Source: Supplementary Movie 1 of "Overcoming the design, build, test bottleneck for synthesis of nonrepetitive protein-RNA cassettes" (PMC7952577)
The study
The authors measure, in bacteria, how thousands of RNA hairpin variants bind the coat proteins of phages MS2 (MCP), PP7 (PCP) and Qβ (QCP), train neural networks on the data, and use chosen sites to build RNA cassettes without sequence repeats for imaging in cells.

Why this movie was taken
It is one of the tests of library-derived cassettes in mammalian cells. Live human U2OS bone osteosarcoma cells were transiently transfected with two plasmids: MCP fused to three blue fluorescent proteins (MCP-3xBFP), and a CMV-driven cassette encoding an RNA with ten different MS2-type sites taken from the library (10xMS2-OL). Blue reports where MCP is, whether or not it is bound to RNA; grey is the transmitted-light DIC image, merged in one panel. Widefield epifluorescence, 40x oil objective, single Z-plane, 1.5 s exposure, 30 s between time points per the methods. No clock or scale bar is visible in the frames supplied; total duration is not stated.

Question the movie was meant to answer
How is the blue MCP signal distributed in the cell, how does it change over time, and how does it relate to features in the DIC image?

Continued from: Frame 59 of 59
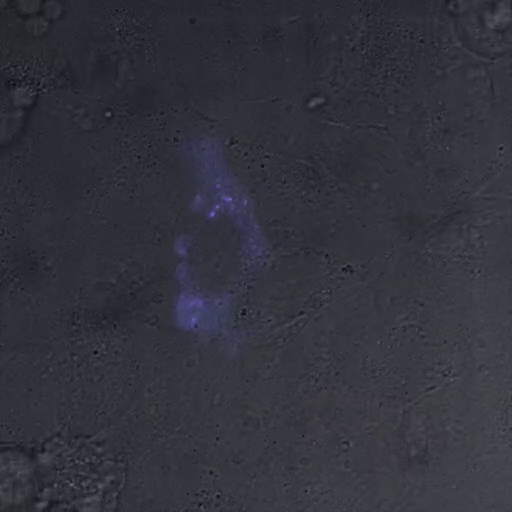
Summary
One transfected U2OS cell makes MCP-3xBFP, which should bind the ten hairpins of the cassette RNA as dimers and concentrate wherever that RNA gathers. The protein filled the cytoplasm and stayed scarce in the nucleus throughout. Puncta at one nuclear pole, blurred patches in frame 1, were resolved from frame 3, when a display change and probable focus shift unmasked them. The main group lasted to frame 59, while fainter outer spots came and went, probably partly through focus. Its bodies jostled locally: some shifted early (frames 9–15), and one pair closed up at frames 43–45, then turned, shortened and lengthened through frame 59 without lasting rounding. In the lobe across the nucleus, diffuse MCP and changing bright spots persisted. Most DIC granules moved independently. The cell's total MCP signal fell by about a fifth from frame 5, probably by bleaching. Each image appears twice, so the movie holds 30 images and spans about 14.5 min at 30 s per image.

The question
Partly answered. MCP is cytoplasmic, nucleus-poor and concentrated in puncta beside one nuclear pole and in the opposite lobe (frames 9, 31, 45, 59). Over time the overall layout persists while individual puncta make small, independent moves. Brightness across frames 1–3 is unreliable because of the display change. Most DIC granules show no match: they occur in MCP-negative areas and rearrange without MCP. One marginal spot in the lobe is an exception, staying in near contact with a dark granule (frames 33–59). The movie cannot show whether the puncta contain cassette RNA, because MCP reports itself, bound or free. In the study's negative control (Supplementary Movie 6), coat protein with a non-matching cassette stays diffuse, without such compact cytoplasmic puncta, which agrees with RNA-dependent puncta; but it uses a different coat protein, QCP, and one cell.

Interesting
1. Two puncta join and turn repeatedly without rounding up (frames 43–59). They may be tethered lysosomes, sticky aggregates or RNA-MCP granules; related hairpin RNA and coat-protein granules are gel-like in vitro and probably in bacteria (PMC9649756), so failure to round does not exclude RNA. I am confident of the shape changes, less so of docking, because a faint spot remains where one body left. Fast z-stacks, cassette RNA FISH, a lysosome marker, photobleaching recovery and a no-cassette control would help separate these.

2. No nuclear MCP spot marks cassette transcription (all frames viewed). Large MCP dimers may enter poorly, so RNA would be tagged only after export. Yet MCP-BFP lights nuclear bodies in another cell of the study (Supplementary Movie 3), so expression level or cell state may matter. Nuclear depletion is clear, its cause is a guess, and a site outside the focal plane could be missed. Adding a nuclear localization signal to MCP and combining z-stacks with RNA FISH would test this.

3. A marginal MCP spot in the lobe and a dark DIC granule turn around each other by about a quarter turn or more (frames 33–43), then keep their orientation to frame 59, always about a micrometre apart. MCP may sit on a vesicle or droplet, or both may be trapped in one pocket. I am confident that they stay together, unsure of attachment. Lysosome and lipid-droplet dyes with faster imaging would distinguish these.

